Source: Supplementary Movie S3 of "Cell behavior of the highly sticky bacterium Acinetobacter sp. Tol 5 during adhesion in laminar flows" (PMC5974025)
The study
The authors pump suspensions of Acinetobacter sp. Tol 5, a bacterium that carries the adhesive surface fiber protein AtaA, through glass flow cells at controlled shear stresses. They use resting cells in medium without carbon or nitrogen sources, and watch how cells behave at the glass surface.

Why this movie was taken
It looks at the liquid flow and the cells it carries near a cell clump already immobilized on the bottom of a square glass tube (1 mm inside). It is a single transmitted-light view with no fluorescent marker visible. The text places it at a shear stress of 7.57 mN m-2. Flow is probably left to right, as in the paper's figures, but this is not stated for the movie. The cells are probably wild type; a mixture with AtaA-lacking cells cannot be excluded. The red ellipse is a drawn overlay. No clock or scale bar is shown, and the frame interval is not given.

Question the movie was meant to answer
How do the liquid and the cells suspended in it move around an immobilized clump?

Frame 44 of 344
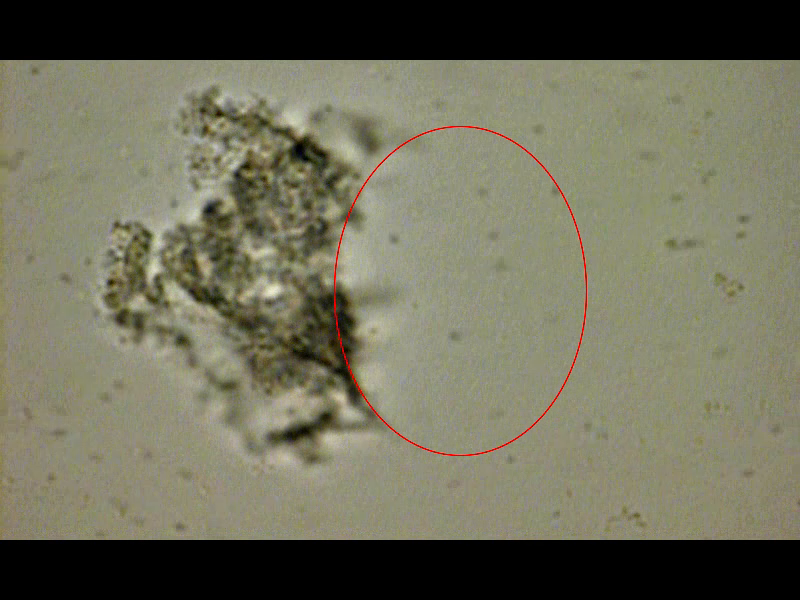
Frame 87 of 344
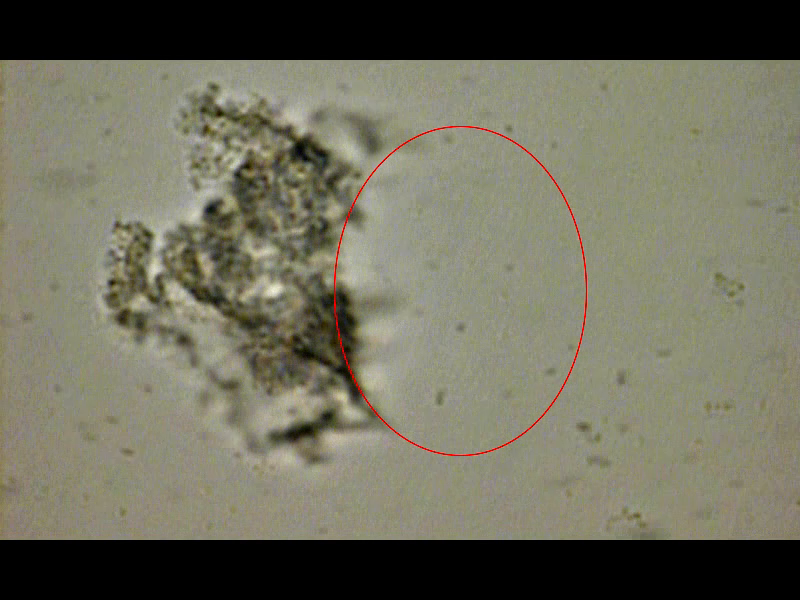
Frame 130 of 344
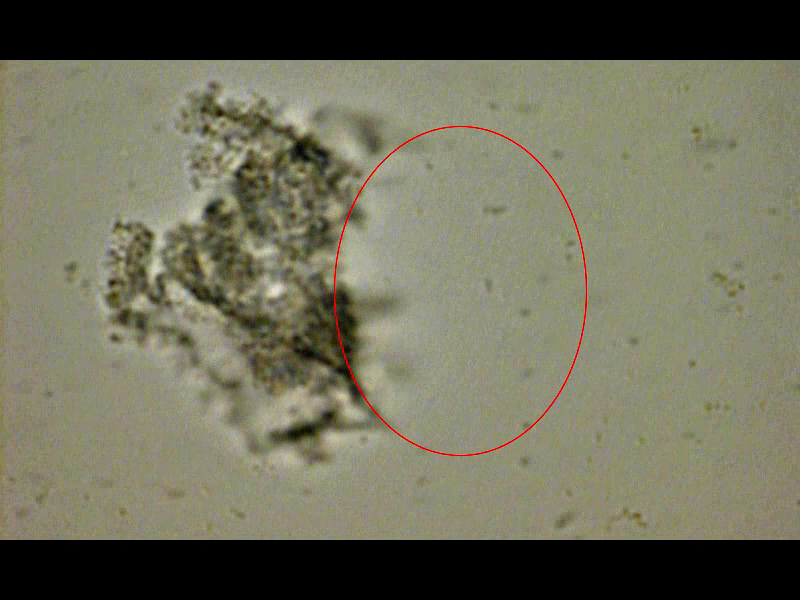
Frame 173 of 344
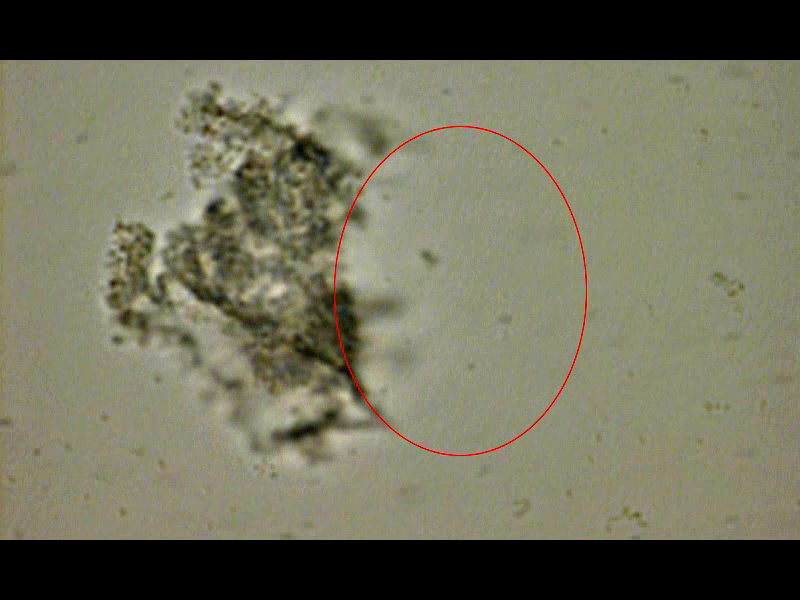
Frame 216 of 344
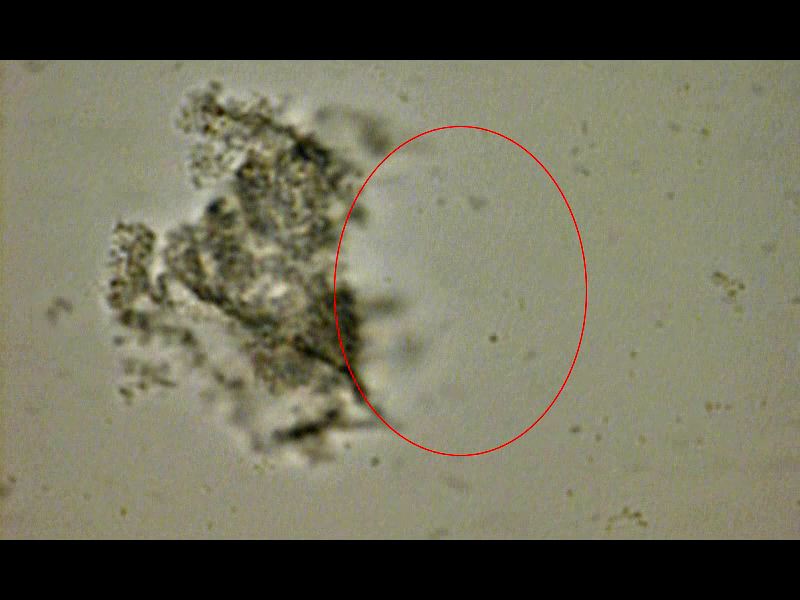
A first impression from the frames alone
Weak return flow behind the clump although the estimated Reynolds number is far below that of an inertial wake. Seen: several cells (about 28-46, 111-126, 285-300) turn inward behind the clump and edge slightly back toward it. A group at 165-173 crosses almost at right angles to the main flow. Established: 7.57 mN m-2 in water-like medium means a wall shear rate near 7.6 per second. Inference: if cells are 1-2 micrometres, the clump is of order 100 micrometres, giving a Reynolds number of roughly 0.1 or less. A classical inertial twin vortex is not expected there. A viscous eddy in the concave rear face or at the clump-floor corner, shaped by lobes, pores and appendages, is a better candidate. Clump architecture, rather than flow speed, would then create the shelter. No closed loop was traced and no scale bar is shown.

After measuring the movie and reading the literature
Two cells drift back behind a bacterial clump
Behind one stuck clump of bacteria, drifting cells are swept in from both sides and nearly stop, and 2 of 46 tracked there creep back toward the clump before leaving; a purely viscous flow could do this, but the cause was not tested in the movie.

The missing tests come first. The movie shows one clump at one flow rate, without depth, scale or frame interval, so the cause of the flow behind it was not tested. I ran no higher-Reynolds simulation, and the call limit is spent.

The authors filmed bacteria drifting past a clump of sticky Acinetobacter on the floor of a 1 mm square tube and read the motion behind it as a twin vortex. The first reader saw weak return flow and doubted inertia.

What is seen: cells are drawn in from both flanks and nearly stop along the flow axis, while upstream cells move at about 11 pixels per frame. The mean flow does not reverse significantly anywhere. Two of 46 shelter tracks run backward by more than 8 pixels, against 0 of 58 elsewhere and no tracks in shuffled frames. Both came from the upper flank. The crossing group does not reverse, and the frames 28-46 example is at most stagnation. After reversing, 2 of 2 cells blur, fade and leave downstream along the midline. That they rise is inferred; blur was not compared with non-reversing cells. No closed loop and no capture was seen.

The argument about cause is a calculation. The paper's Reynolds number of 4.8 is given for the round cell at 400 microlitres per minute; the square cell ran at 63.8. I get about 1.2 for the square tube and, with a clump size inferred from cell size, about 0.1 or less at the clump. That makes an inertial vortex unlikely. A coarse simulation at Reynolds number 0.1 shows that a tall wedge or box on a wall is enough to give side inflow, near-floor reversal and weak upflow. It also limits the idea: reversal almost vanishes for a low wedge and just above the floor, and the box reverses upstream, which the movie does not. A discarded bead model did not support the upflow. A concave face or pores are not required, nor excluded.

The other movies cannot test reversal; 0 of 3 show it. I viewed Figs 4 and 7 and the supplement text, but not Fig. 3, whose clump thickness would help. The eddy itself is in the paper; viscous and low-Reynolds secondary flows are known, and leeward attachment has another known route. What remains new is modest: a count, the cells' departure, and a Reynolds-number mismatch. The deciding test is to vary flow rate while imaging depth: a viscous eddy should keep its shape.

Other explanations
1. Stagnant converging wake with no sustained reversal: 0.20. For: mean vx is zero or positive, 44 of 46 shelter tracks do not reverse >8 px. Against: two smooth backward runs at ~1 px jitter, 0 of 58 elsewhere.
2. Viscous but closed or differently shaped eddy (concave face, lobes, floor corner): 0.12. For: the clump is irregular and depth is unknown. Against: 2 of 2 reversing cells left instead of circling.
3. Inertial twin vortex (source paper): 0.07. For: inflow from both flanks. Against: square-tube Re about 1.2 and inferred clump Re <=~0.1 (calculated), 0 closed loops. Flow-rate test not available.
4. Porous suction or clump deformation: 0.04. Deformation is downstream and slow; porosity was not tested.
5. Tracking mismatch or motility: 0.02. 0 shuffled tracks; both cells checked by eye.

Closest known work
Nearest opened: PMC5974025 (source). Same movie and same recirculation claim; it differs in calling the cause an inertial twin vortex.
PMC7275075 (opened by keyword): leeward attachment of bacteria to pillars, through motility and shear; differs in mechanism.
PMC4904103 (opened by keyword): low-Re (0.02-0.1) three-dimensional secondary vortices at channel corners linked to streamers; same in low-Re vortices guiding biomass, differs in being a channel corner and a simulation.
PMC4538384 (seen in search, not opened): floc streamers in creeping flow.
Viscous eddies near wall-mounted bodies are textbook knowledge from memory, not located in the searches.
Left as new: the count of reversing cells, their departure, and the mismatch between the quoted Re and the square tube, for this one clump.

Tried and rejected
A first strict tracker found almost nothing in the shelter although cells were visible; the revised one recovered cells seen by eye. Coarse PIV limited to 30 px saturated in fast flow, so only the slow shelter was used. A bead-shell zero-Re model leaked and gave irregular and often downward flow behind the body; not used, though it does not support the upflow. Automatic seeding for 28-46 and 165-173 failed; existing tracks and frames by eye were used. A search on trapping behind thrombi returned nothing useful. Not run, calls spent: simulation at higher Re, blur control in non-reversing cells, tracking of Movie S1, viewing of Fig. 3.

